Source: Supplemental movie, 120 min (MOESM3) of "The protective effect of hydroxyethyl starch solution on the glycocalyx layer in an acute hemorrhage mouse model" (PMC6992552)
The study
The authors implant dorsal skinfold chambers, windows onto the skin microvessels, in male BALB/c mice. They withdraw blood, replace it with saline, saline plus albumin, or saline plus the starch HES130, and use intravital fluorescence microscopy to examine the glycocalyx (the layer lining the endothelium) and vascular permeability.

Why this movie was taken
It follows the starch itself. HES130 labelled with fluorescein (FITC) was given, and the microcirculation was filmed at 120 min after administration; companion movies are at 15 and 60 min. Brighter grey means more fluorescence. Single greyscale panel, 68 frames, no printed labels, clock or scale bar. The frame interval and scale are not stated, nor is whether this mouse was bled. The vessels are not labelled as arterioles or venules in the frames.

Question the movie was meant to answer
Where is the fluorescent starch found in and around the vessels at this time after administration?

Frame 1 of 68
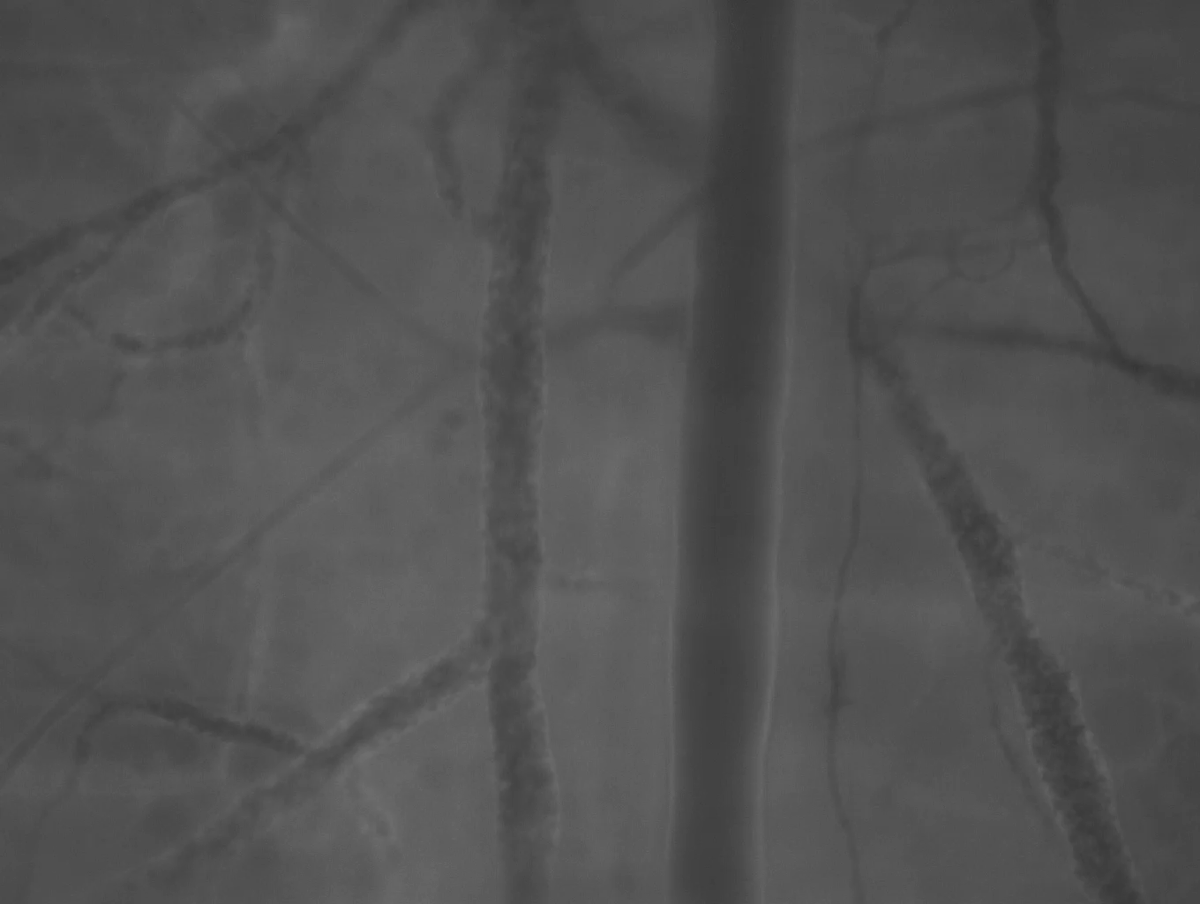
The mouse skin microcirculation here is a network of larger vessels, side branches and capillaries crossing thin tissue. Red cells normally crowd the centre of the stream and leave a plasma-rich sleeve at the wall, where the endothelial glycocalyx, a mesh of proteoglycans and glycoproteins, helps limit the escape of large molecules. HES130 is a polydisperse starch colloid: small chains are filtered by the kidney, while larger ones stay in plasma longer. The movie asks where its FITC label lies two hours after dosing.

At this moment the lumens are darker than the tissue, because packed red cells displace labelled plasma and haemoglobin absorbs the light. Dark lumens therefore do not show that starch has left the blood. Thin bright margins flank the widest vessel and parts of the granular ones, consistent with label in the marginal plasma, at the glycocalyx or in the wall; this resolution cannot separate them. The diffuse tissue signal could include leaked starch, but also autofluorescence or out-of-focus light, and without a pre-dose image it cannot be apportioned. Red-cell texture is visible in the granular vessels, whereas the widest has a smooth core, probably blurred by faster flow; later frames must test that.

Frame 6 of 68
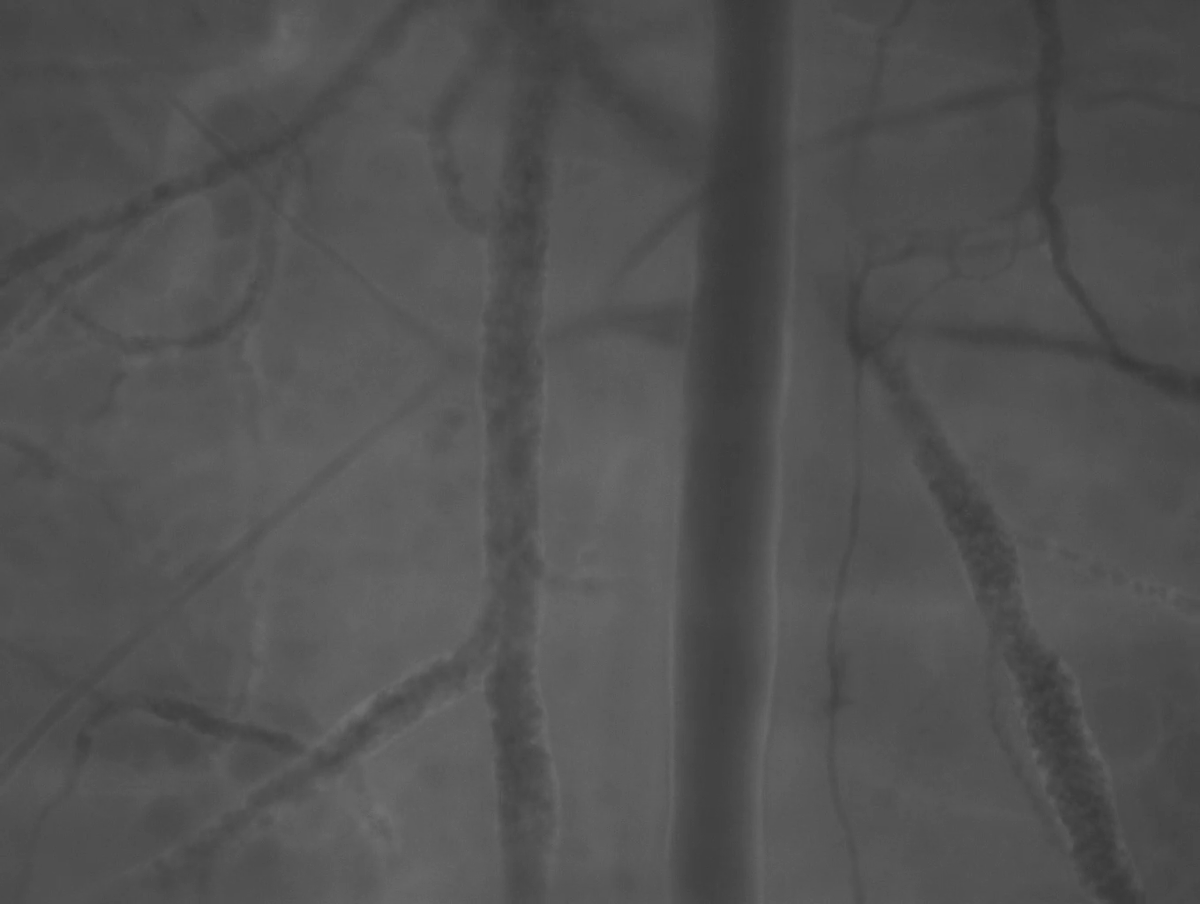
Blood is flowing through this network as a collecting tree, and red-cell supply to its narrow channels varies from moment to moment. In the granular vessels the walls hold still while the red-cell texture travels along them. The oblique branch's cells run toward the central vessel, whose own cells advance by roughly half a vessel width per frame past the junction and onward, so the two streams join and the central vessel is a venule. The small loop beside it also empties into it: the loop at first fades before reaching the venule, then fills as a continuous dark column to the junction. The curved capillary farther out changes from separate dark segments to a more even column. Red cells probably travel these channels in trains separated by plasma gaps, so such darkening reports cell passage, not starch loss.

The widest vessel stays smooth, which fits fast flow blurring its cells, though focal depth could contribute. Its bright margins persist, as would either a steady plasma sleeve or label held at the wall. The tissue signal shows no clear change, so no new leakage is evident over this short interval.

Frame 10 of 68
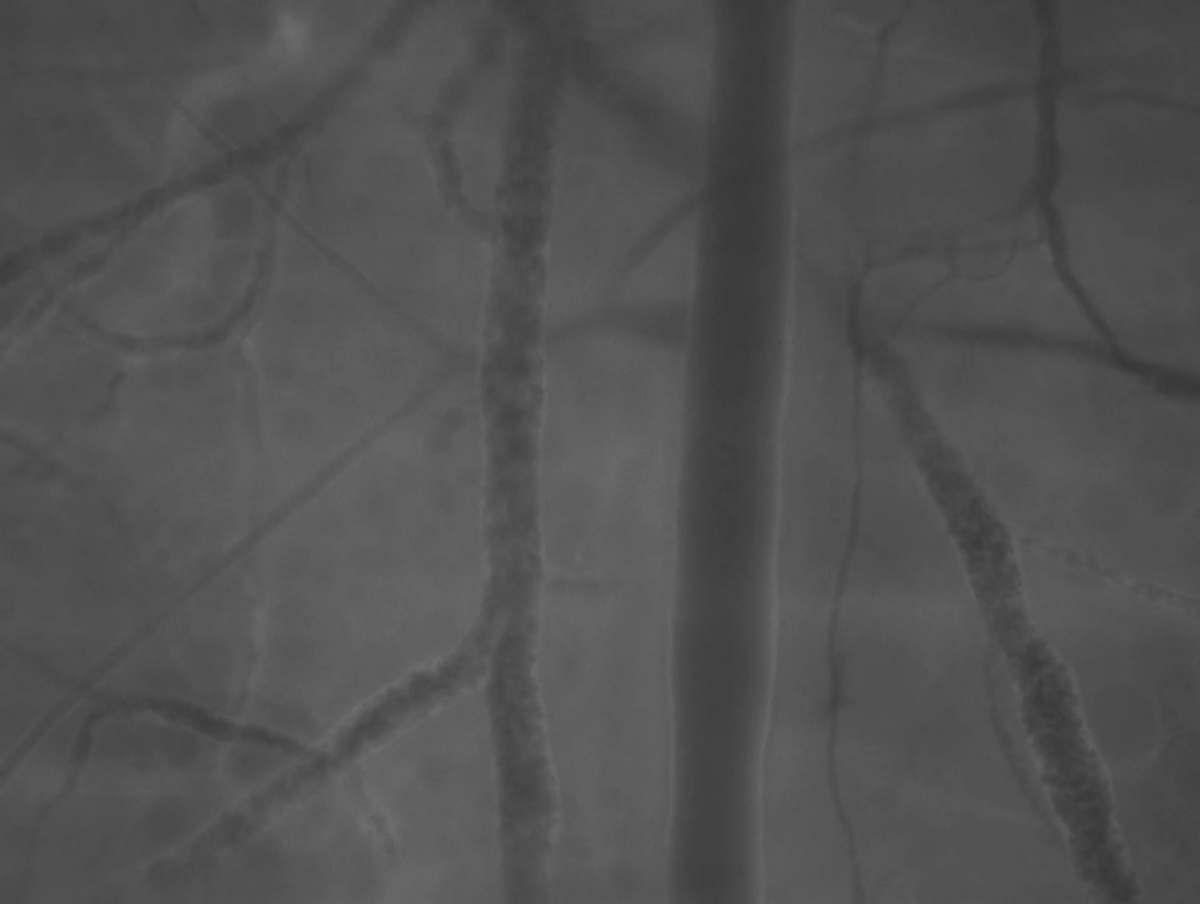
Red cells keep moving through the granular vessels as a loosely packed, changing suspension. In the central venule the dark clumps and paler gaps are replaced in every frame while the wall outline and calibre hold. The gaps are probably plasma-rich pockets, where any circulating starch would be carried, but they are too faint to show how much label remains.

Where the oblique branch meets this venule, a pale streak now runs from the crotch into the shared lumen, between two darker red-cell columns. The cells of both limbs move into that lumen, so the streak is best read as plasma left between two laminar streams that stay side by side after they join. It varies between frames as clumps pass, but it lies where such an interface should.

The faint beaded capillary beside the other granular vessel carries its red cells toward that vessel in separated groups, so that vessel too is collecting blood. Bright margins and tissue signal show no sustained change, giving no evidence of fresh starch leakage or loss from the wall region.

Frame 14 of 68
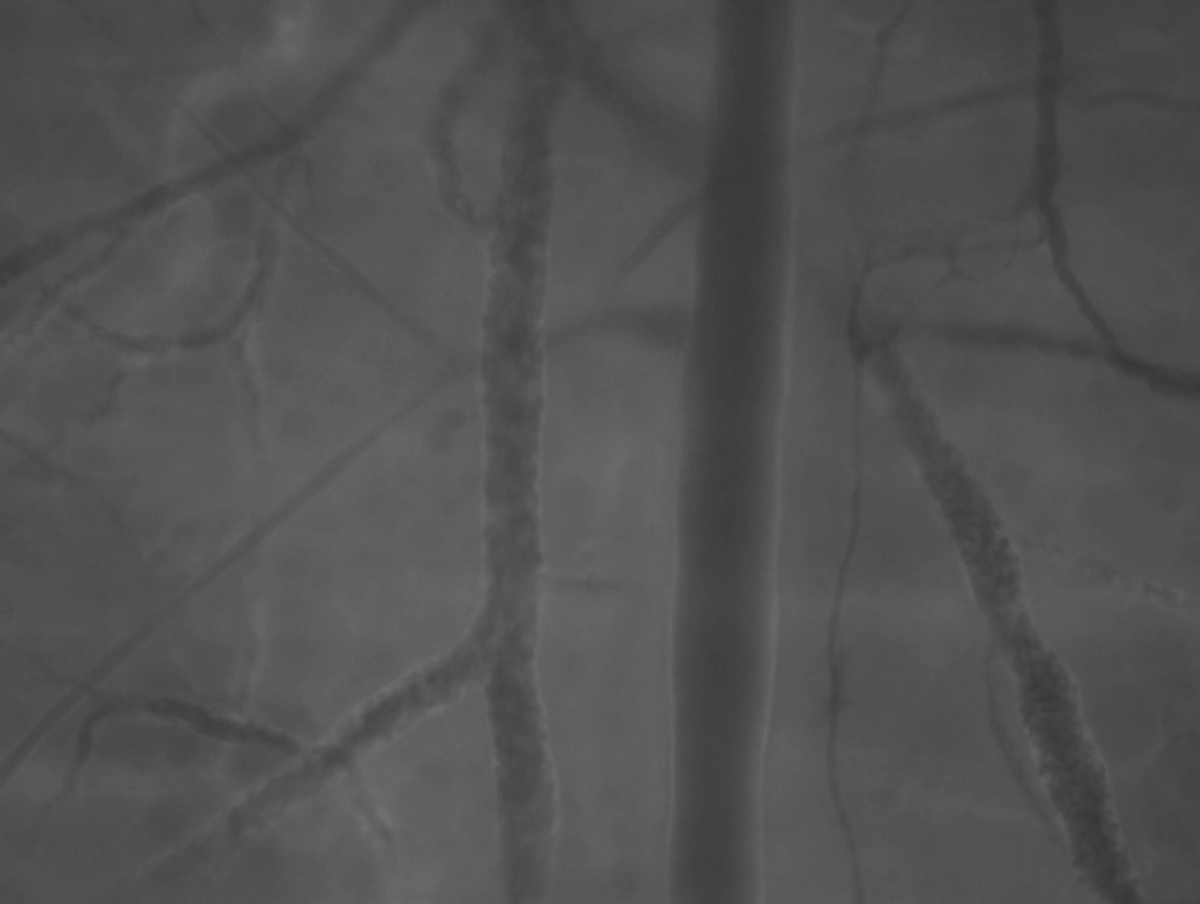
Red cells keep feeding this network in uneven bursts while the vessels themselves hold steady. The small vessel drains slowly into the oblique branch; it carried a dark column close to the junction, but a pale gap now separates that column from the shared stream. Fewer red cells are probably crossing its mouth, leaving plasma there; the gap is not evidence of a starch surge. The beaded capillary also shows changing spacing, as expected for separated cell groups.

At the confluence, the pale streak weakens and then partly returns. A plasma layer between the two joining streams explains it, thinned whenever clumps from either limb press against it.

The tissue stays still, and the widest vessel's bright margins keep the same place along both of its edges. They therefore belong to the vessel edge, though refraction there could contribute alongside starch in marginal plasma or at the glycocalyx. No spreading tissue signal indicates new leakage.

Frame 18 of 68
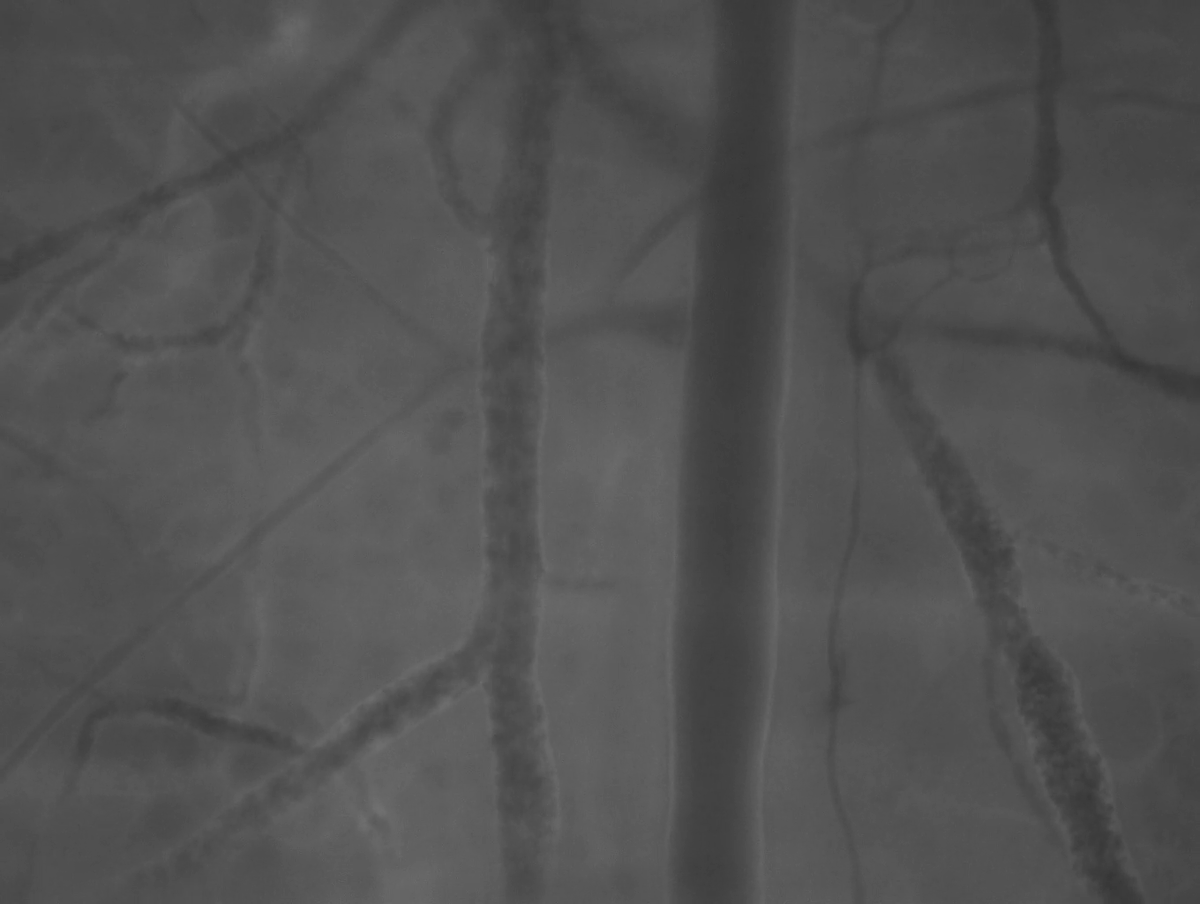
Red-cell delivery keeps fluctuating over this interval, with no lasting change in the vessels or in the label around them. The small vessel's dark tip first extends back toward the oblique branch, then a pale gap reopens at its mouth, so these are brief plasma intervals in a slow inflow rather than a blockage. The curved capillary fills instead: its column becomes darker and more continuous along most of its length, while the beaded capillary still shows spaced dark units. Neighbouring capillaries therefore receive cells independently, as expected when red cells divide unevenly at branch points upstream.

The granular vessels keep their calibre as their cell pattern moves through, giving no sign of constriction or dilation. The tissue holds still, and the pale margins neither broaden nor spread into it. Starch clearance and slow leakage would probably take much longer than this clip, so stability here cannot exclude either.

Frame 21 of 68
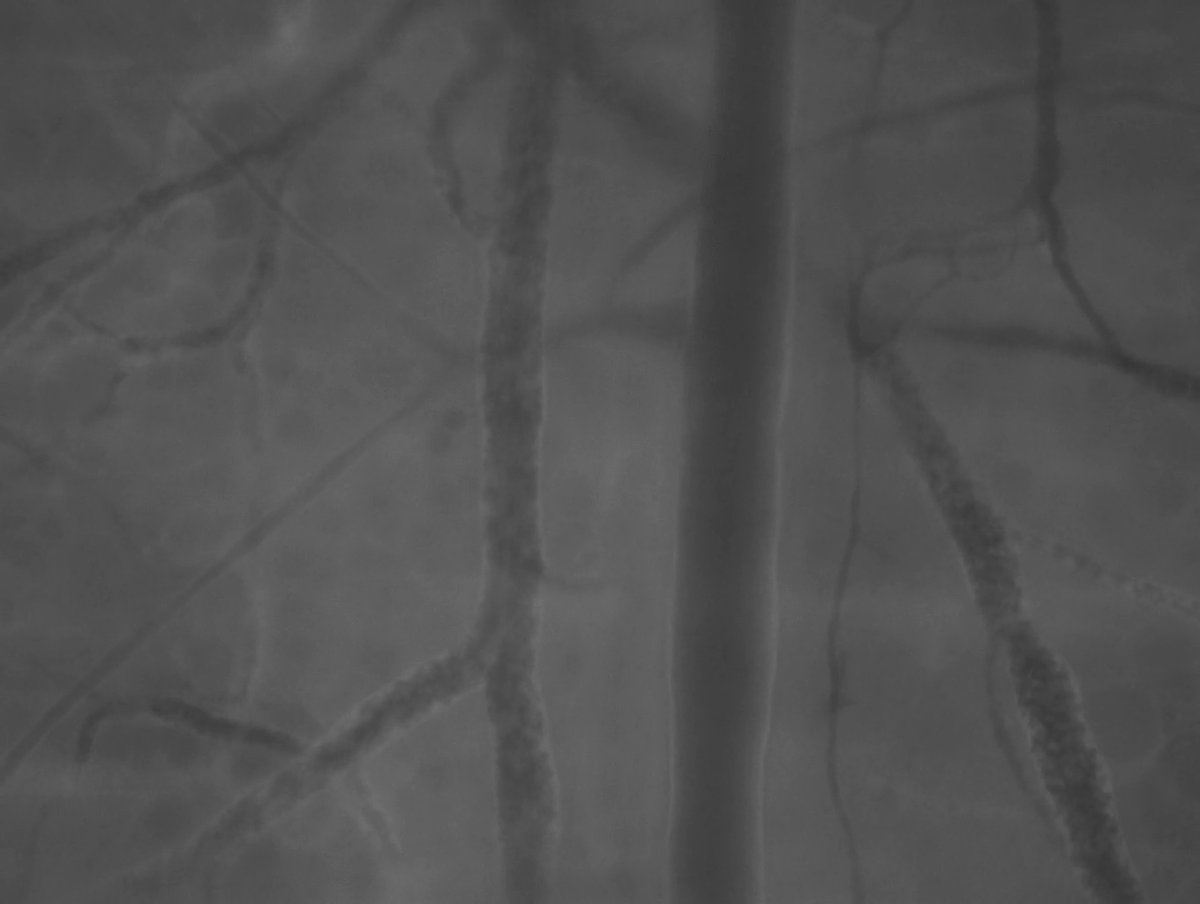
Red cells in the short side branch are entering the central venule. The branch's cells move toward the larger lumen, and a dark patch appears inside that lumen at the branch mouth, fades, and then returns as a compact clump against that wall. This fits a capillary delivering cells in pulses, although a chance clump in the main stream could look similar.

The loop higher up breaks from a nearly continuous column into dark units, so its cell supply has thinned again. The fine vessel below the oblique branch does the reverse: its short dark core extends into a thin beaded dark line with pale edges, as when a train of red cells enters a capillary. The pale edges could be plasma, wall label or refraction.

Along the central venule's wall beyond the oblique branch, a bright feature has crept downstream since the start, at less than a tenth of the red cells' pace. A leukocyte rolling on the endothelium would move this way, but no cell outline is visible.

Larger vessels keep their calibre, and their pale margins neither widen nor spread, so this interval shows cell traffic rather than starch redistribution.

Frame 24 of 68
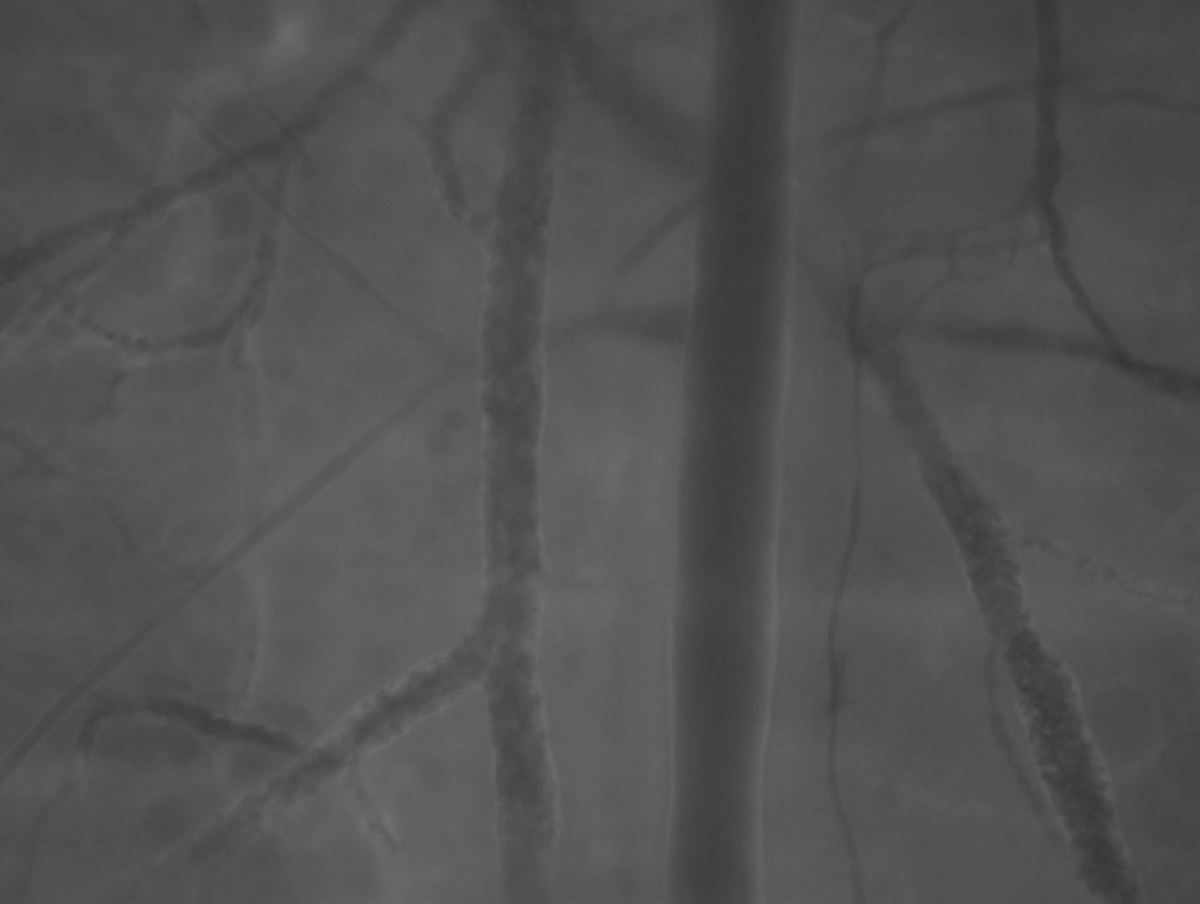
Red cells are still arriving at the junctions in pulses. The dark clump at the mouth of the short side branch persists for one more frame, then disappears as the branch itself turns fainter, leaving the pale wall margin exposed. Because the branch drains into the central venule, their joint fading fits a thinning supply of cells from a feeding capillary, with the clump swept on by the main stream.

The upper loop pales briefly, then regains a more continuous dark column, with a small gap left near its junction. Such quick refilling suggests uneven cell delivery rather than a plug. The thin dark line in the fine vessel below the oblique branch breaks into two dark segments separated by a pale gap, as when a cell train spaces out. The pale edges beside it could be plasma or wall.

Vessel calibre and the tissue signal stay steady. Because the margin reappears when cells move away, its visibility depends partly on red-cell position, so it cannot by itself measure starch bound at the glycocalyx.

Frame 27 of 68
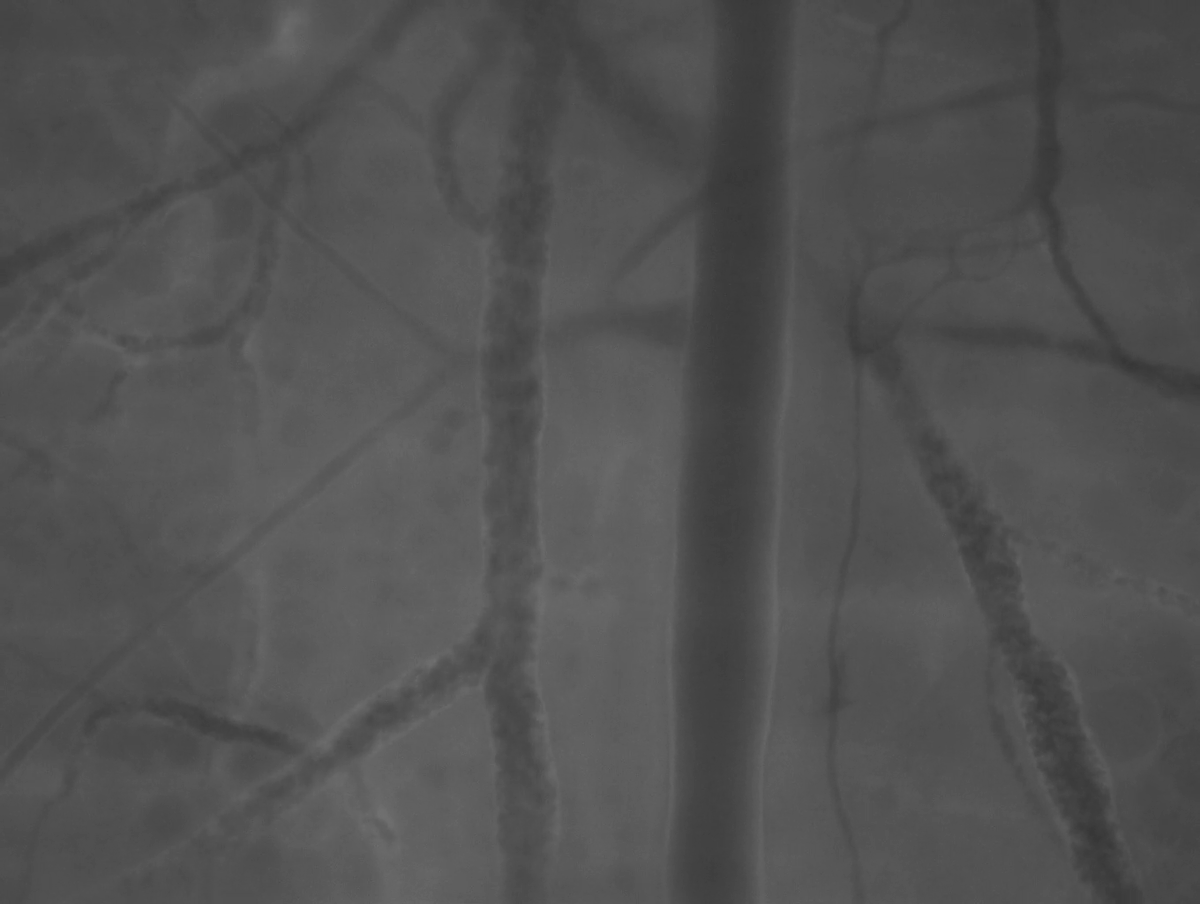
Red cells have re-entered the short side branch of the central venule as separate units. Its faint line gains a short dark segment beside the main lumen, then shows spaced dark spots with pale gaps. The cells move toward the venule, so this is a feeding capillary carrying intermittent cell groups.

The upper loop has closed its gap and now holds a fairly even dark column right up to its junction, so its thin supply was again brief. The small vessel that joins the oblique branch starts to pale just beyond its far bend, so a cell-poor stretch is entering it from upstream. At the confluence, the shared lumen pales just above the crotch and then darkens again, as a passing plasma-rich stretch from either limb would produce.

Vessel calibre, pale margins and tissue signal show no lasting change. Any starch in plasma or at the wall is not visibly redistributing over this interval.

